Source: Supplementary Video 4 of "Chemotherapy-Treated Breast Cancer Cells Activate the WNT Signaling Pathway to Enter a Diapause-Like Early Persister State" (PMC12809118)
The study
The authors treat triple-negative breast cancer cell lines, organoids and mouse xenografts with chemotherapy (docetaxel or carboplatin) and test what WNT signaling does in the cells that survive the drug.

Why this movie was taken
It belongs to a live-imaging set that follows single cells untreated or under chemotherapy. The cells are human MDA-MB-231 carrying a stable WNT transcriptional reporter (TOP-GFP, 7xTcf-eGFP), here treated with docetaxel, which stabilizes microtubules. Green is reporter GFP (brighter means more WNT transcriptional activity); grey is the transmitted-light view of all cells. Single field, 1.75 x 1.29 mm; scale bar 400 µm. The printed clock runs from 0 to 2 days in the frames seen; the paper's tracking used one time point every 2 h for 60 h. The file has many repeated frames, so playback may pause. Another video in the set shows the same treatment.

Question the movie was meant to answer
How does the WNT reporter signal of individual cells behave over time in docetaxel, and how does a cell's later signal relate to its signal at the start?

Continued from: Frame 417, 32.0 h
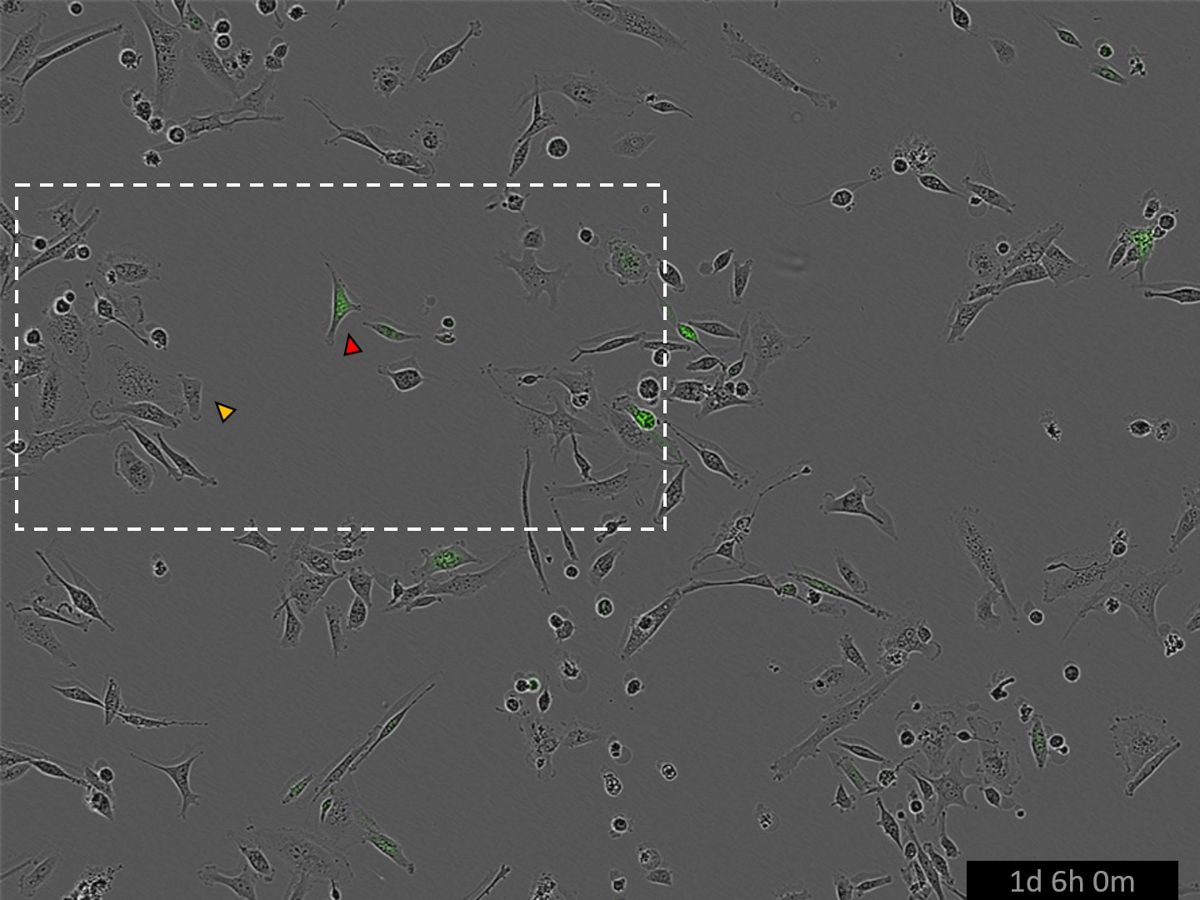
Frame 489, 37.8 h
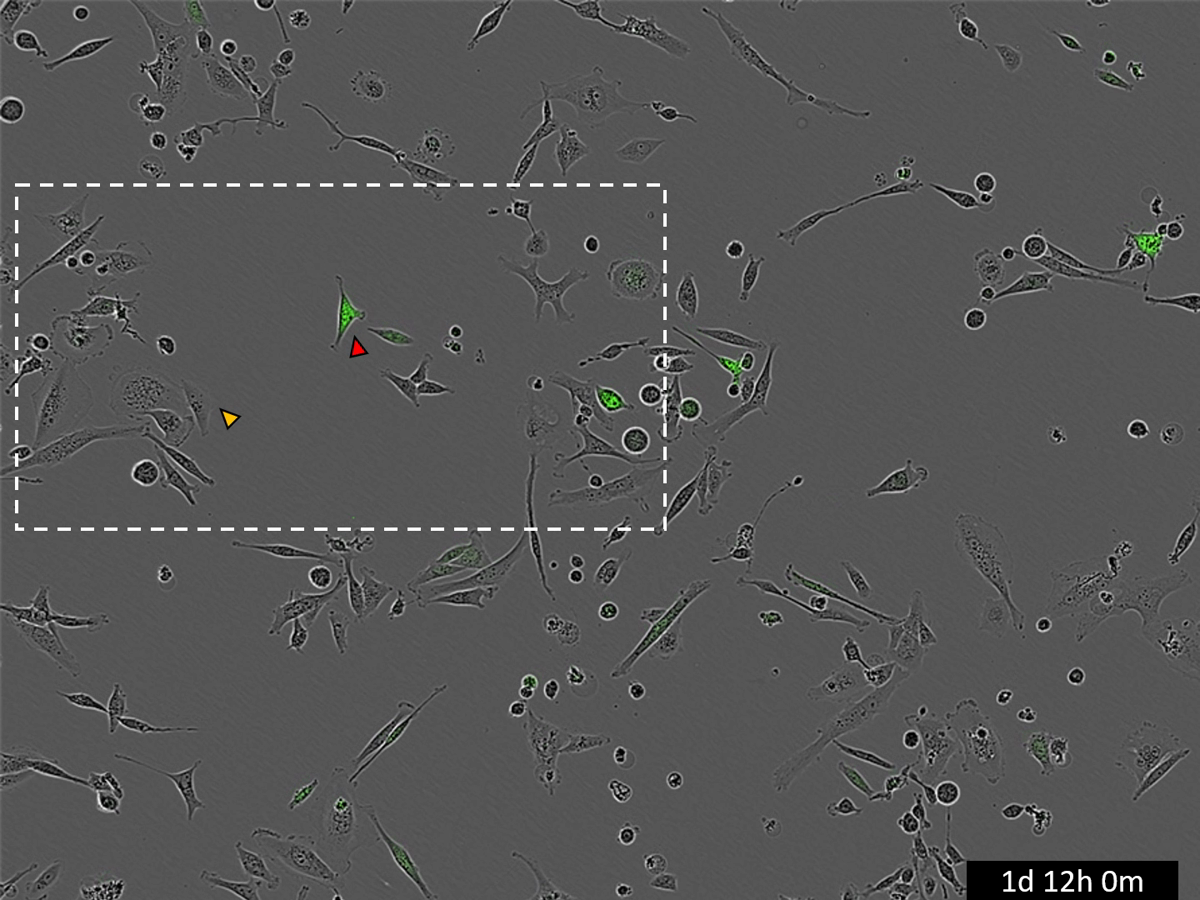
The docetaxel-treated cells that switched on WNT activity are still gaining it. The first arrowhead's cell stays attached and spread while its GFP more than doubles between 30 and 36 h, so eGFP is being made faster than it is lost and TCF-driven transcription was active recently. Its small neighbour stays weakly positive, and the second arrowhead's cell remains dark. A long spindle below the cluster gains faint GFP without rounding, probably another late activation. Well outside the outline, a branched, attached cell that was only dimly positive at 24 h is now among the brightest.

Mitosis carries on alongside. A dark cell near the first arrowhead's cell rounds by 32 h and is three joined, dark cells by 34 h. This fits multipolar division, which microtubule drugs cause in breast cancer cells and which typically yields inviable progeny (PMC10602348).

The bright cluster cell, positive since 0 h, is round at 32–34 h and partly re-spreads by 36 h as one visible body, still bright, so passing through a rounded state need not erase the reporter state. The weakly positive cell below the outline also rounds, then re-spreads dimmer as apparently two cells. Sharing of eGFP and flattening probably explain that drop, whereas its earlier gain came while it was spread.

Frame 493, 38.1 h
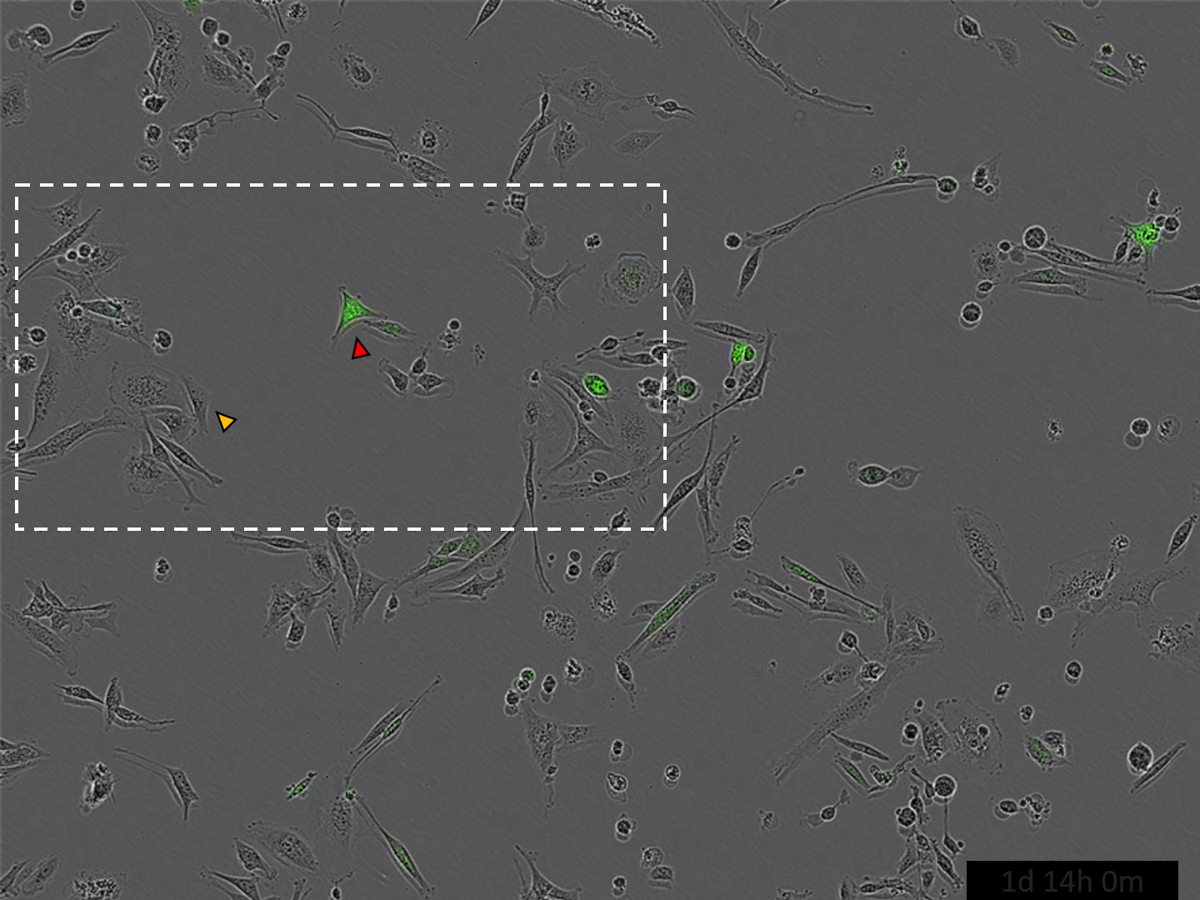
Docetaxel-treated cells are leaving mitosis while the WNT-reporting cells keep their state. Two large, dark cells, one in the cluster and one below the second arrowhead's cell, were round at 36 h and have flattened by 38 h into broad, granular sheets with no clear separation yet. Similar cells were still spread there at 34 h, so rounding probably lasted under 4 h, too brief to show a long mitotic arrest. Mitotic slippage is possible, but so is division whose products still overlap; nuclei are not resolved. Neither clearly gains GFP, so leaving a rounded state does not switch on TCF-driven transcription within 2 h.

The first arrowhead's cell has spread into a broader triangle yet stays bright, although spreading should dilute its signal; this supports sustained reporter content. Its weakly positive neighbour now touches it and looks slightly brighter, but one step cannot show that contact raised WNT activity. The spread cell at the outline's far end keeps the faint, patchy GFP it has shown on and off since the start, weaker than at 34 h, so it is not a new activation. The bright cluster cell remains compact, so its intensity partly reflects shape. The second arrowhead's cell stays dark.

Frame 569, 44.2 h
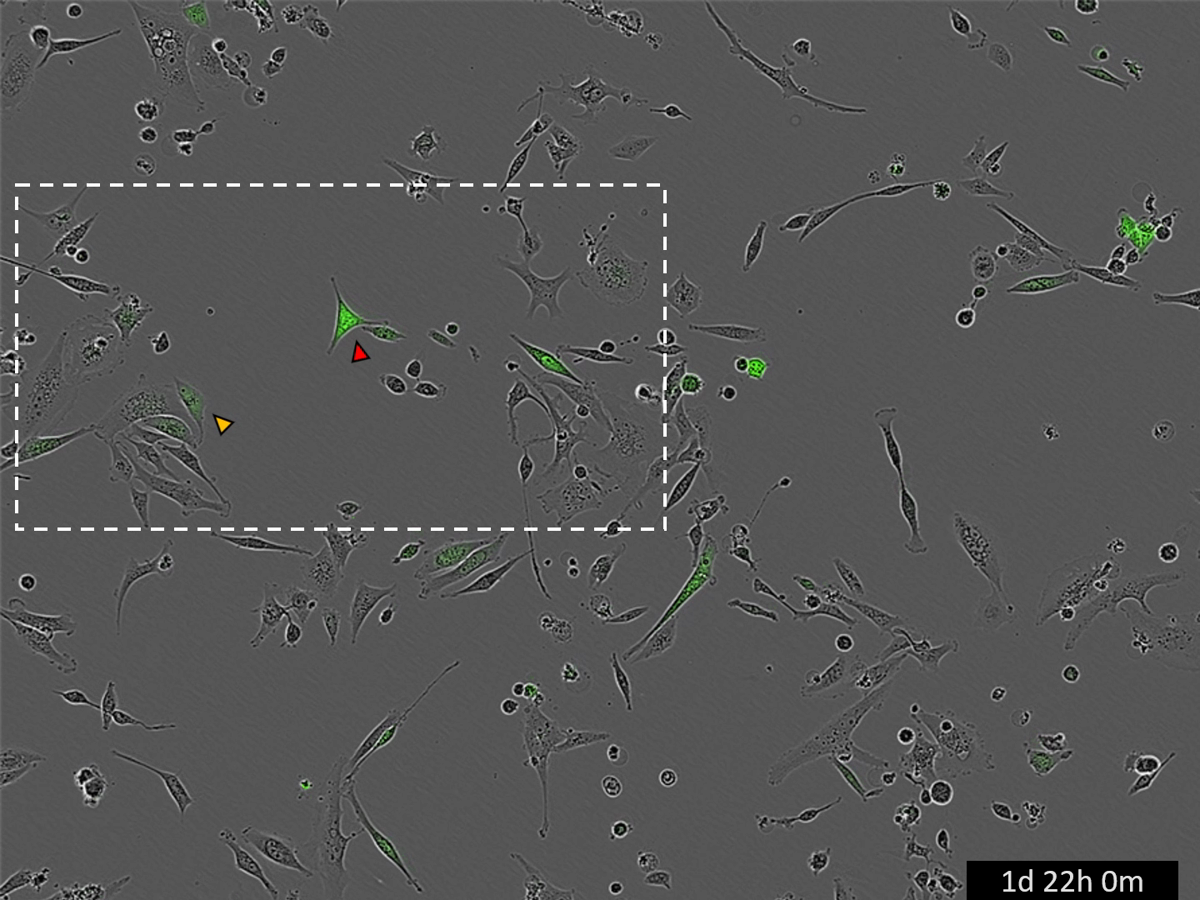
Docetaxel-treated cells are still switching on WNT activity, at widely different times. The second arrowhead's cell is dark at 40 h, barely positive at 42 h, clear by 44 h and twice as strong at 46 h, about 16 h after the first arrowhead's cell began reporting. It remains attached and spread, so rounding cannot explain the gain; TCF-driven transcription probably began hours earlier. Its large granular sister from the 22 h mitosis lags, nearly dark, so one disturbed division can give unequal reporters. A curved neighbour and a spindle at the group's edge also brighten. The curved cell was already separate before that mitosis, so recent shared ancestry does not explain it; a local WNT ligand could.

The first arrowhead's cell stays bright, and the cluster cell elongates without losing its signal, so its brightness was not just compaction.

Division continues, sometimes unevenly. Below the second arrowhead, the cell that flattened at 38 h resolves by 42–44 h into a broad cell and two narrow ones, so it divided rather than slipped; the one in the cluster stays single. Below and outside the outline, a faintly positive cell rounds by 42 h, splits by 44 h and leaves two nearly dark, still-connected spindles by 46 h. The three apparent sisters near the first arrowhead stay small and compact, perhaps because uneven chromosome shares have made them unfit.

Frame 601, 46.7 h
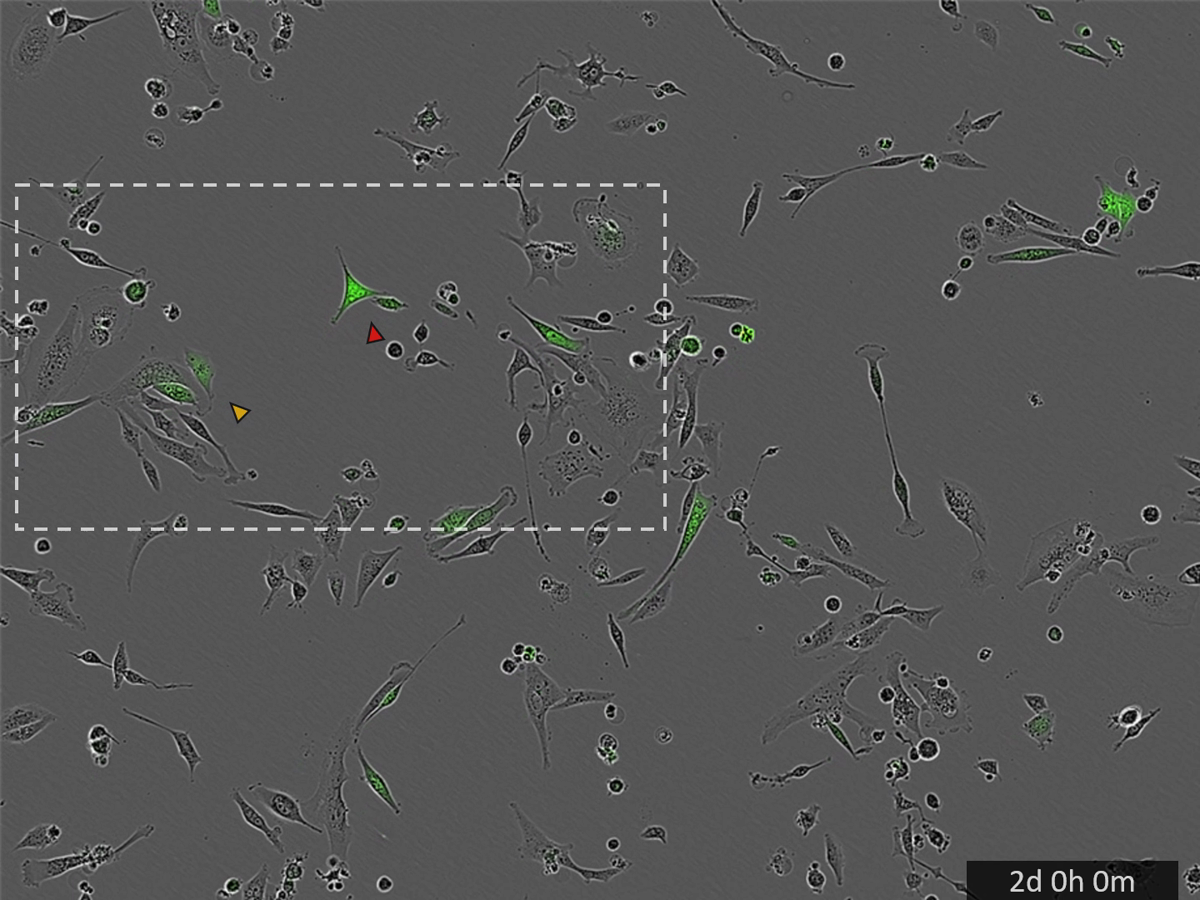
Docetaxel-treated cells are still adding to the WNT activity they gained while others keep rounding or blebbing. Between 46 and 48 h both arrowhead cells stay attached, spread and GFP-positive, although both began dark. The second cell's signal rises by about a third in these 2 h and has grown at each step since 42 h, so its gain was not a passing flicker and TCF-driven transcription was active recently. The first cell's signal grows only slightly, as if production and loss are near balance.

Some apparent gains are weaker evidence. A pointed, weakly positive cell near the second arrowhead's group rounds with obvious GFP, and a small, faint spindle below the outline also becomes more compact and brighter; concentration could explain both. The large flattened granular cell at the outline's far end retracts with patchy signal, possibly mitotic entry or early death.

Outside the outline, a bright compact cell becomes several lobes yet keeps its GFP, so its membranes probably remain intact; blebbing, abnormal division and apoptosis are all possible. The three apparent sisters near the first arrowhead diverge: one looks spread again, weakening my suggestion that all three were unfit, while another is smoothly round.

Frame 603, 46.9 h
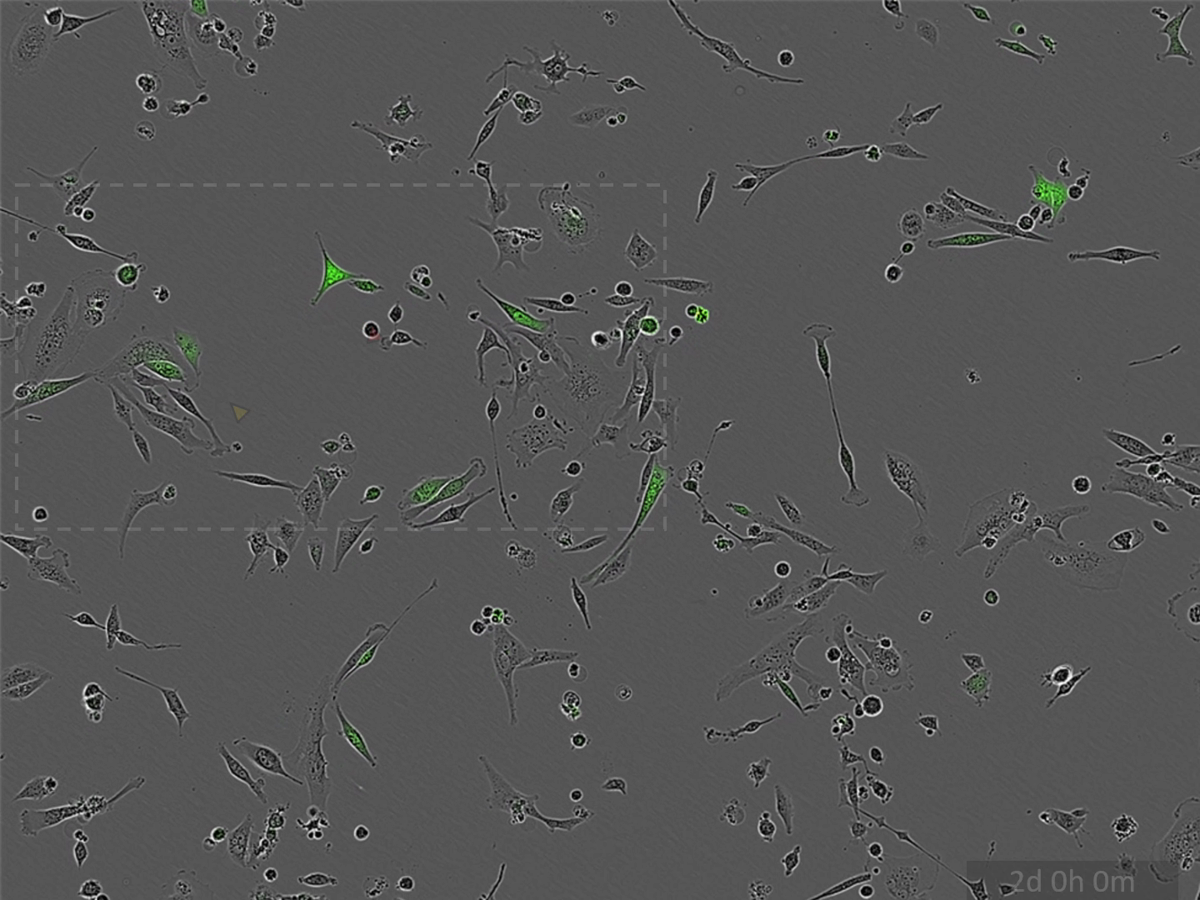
The docetaxel-treated cells have not moved on: the clock still reads 2 d, and their spacing shrinks in proportion as the view zooms out, so the arrowhead cells' unchanged GFP here is not further evidence of sustained WNT activity.

The held 48 h state is still informative. At least twenty cells in this partial view now show GFP, against fewer than ten in the whole field at the start, and because both arrowhead cells were followed from dark to bright, selective survival of WNT-high cells cannot be the whole explanation. Reporting cells include slender spindles as well as broader ones, while several of the largest flattened cells stay dark or nearly so, including one in the cluster that flattened at 38 h without dividing visibly. The second arrowhead's small cell outshines its large granular sister. Enlargement and probable polyploidy therefore do not seem sufficient to switch on TCF-driven transcription, although spreading also dilutes GFP.

The bright lobed cell outside the outline may be dying, because apoptotic fragments can stay sealed and hold eGFP for hours.

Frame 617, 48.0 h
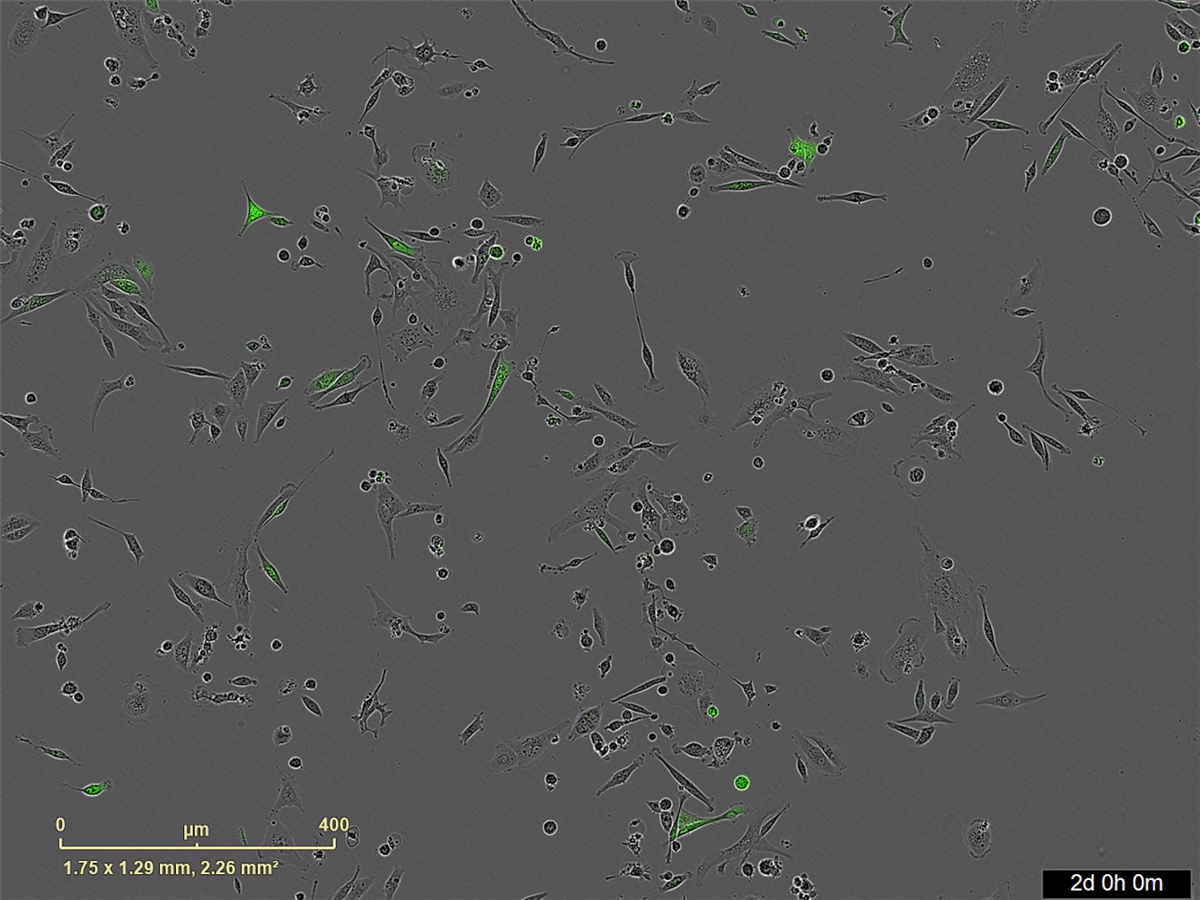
The docetaxel-treated cells are still at 48 h: the clock reads 2 d, and their spacing shrinks as the view zooms back out to the whole field. None moves, divides, dies or changes its reporter level, so the bright lobed cell's fate stays open.

The full field makes the comparison with the start fairer. With the rest in view there are roughly 30 to 40 GFP-positive bodies, a few of them probably dying fragments, against about eight judged the same way at 0 h; they include a strong round cell and a branched, attached one. The gain is therefore not confined to the outlined neighbourhood, although most cells remain dark. Even the crowded group at the field's far edge holds only scattered reporters, so crowding alone does not seem to switch on TCF-driven transcription; a local ligand could still matter in smaller groups.

Two nearly dark cell bodies joined by a long, thin strand are the daughters of the cell that rounded at 42 h and split by 44 h. They have crawled far apart while still tethered, so their final separation is delayed by 4 h or more. Docetaxel-stabilized microtubules in the bridge could contribute, but the frames do not show its contents.

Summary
WNT ligand lets β-catenin escape destruction and join TCF on DNA, here driving a long-lived eGFP. Docetaxel acts separately, over-stabilizing microtubules and disturbing mitosis. At 0 h, about eight of a few hundred MDA-MB-231 cells clearly reported WNT activity. From 2 h, cells rounded, often for hours, then became lobed and re-spread. Exits varied: the first arrowhead's cell pinched into two bodies at 4 h yet was one spindle by 6 h, the second's divided unevenly at 22–24 h, another gave three cells at 34 h, and a cluster cell flattened by 38 h as one broad body. A bright round cell blebbed at 18 h and was GFP-negative debris by 20 h, so early WNT activity did not guarantee survival. Dark attached cells then switched on: the first arrowhead's cell between 24 and 26 h, the second's at 42–44 h, both still rising at 48 h. By then roughly 30 to 40 bodies reported, though most cells stayed dark. Rounding and flattening also changed apparent brightness, so gains in cells that stayed spread are the strongest evidence.

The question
The movie answers partly. Later signal was not fixed by starting signal: both arrowhead cells began dark, then gained GFP while attached and spread. Selective survival of WNT-high cells therefore cannot explain all the late reporters. Starting signal also often persisted: the bright cluster cell stayed positive to 48 h, through rounding at 32–34 h. Weak round cells dimmed severalfold on flattening, but in at least one such lineage GFP rose again from about 24 h and lasted to 48 h. The bright round cell died. In the paper's companion untreated video dark cells also switch on, by about 30 h, so activation does not require docetaxel. By the same detection, reporters there rose from 5 to 16 in a far denser field, against 8 to 38 here, so they were probably more frequent under the drug. That is one field each, from different starting populations. Stable eGFP can hide shut-off.

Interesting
Both arrowhead cells first reported roughly 18–20 h after leaving an abnormal mitosis: apparent failed cytokinesis in one, uneven division in the other. Disturbed mitosis could prime delayed WNT activation. Confidence is low, with two cells, and untreated cells activate too. Imaging a histone marker with the reporter in many cells would test whether onset follows mitotic exit.

Reporting cells often lay beside other reporters. Ancestry does not explain the clearest pairs: the first cell's small neighbour came from a different, already positive cell, and the second cell's curved neighbour was separate before that mitosis. Short-range WNT is possible; confidence is moderate for the pattern, low for the cause. A Porcupine inhibitor, which blocks WNT secretion, would test this.

Several of the largest flattened cells stayed dark while slender spindles reported, and the second arrowhead's small cell outshone its large sister, so probable polyploidy seems insufficient for activation. Confidence is moderate, because spreading dilutes GFP and reporters can be silenced. Measuring DNA content, total GFP per cell and AXIN2 RNA would test this.

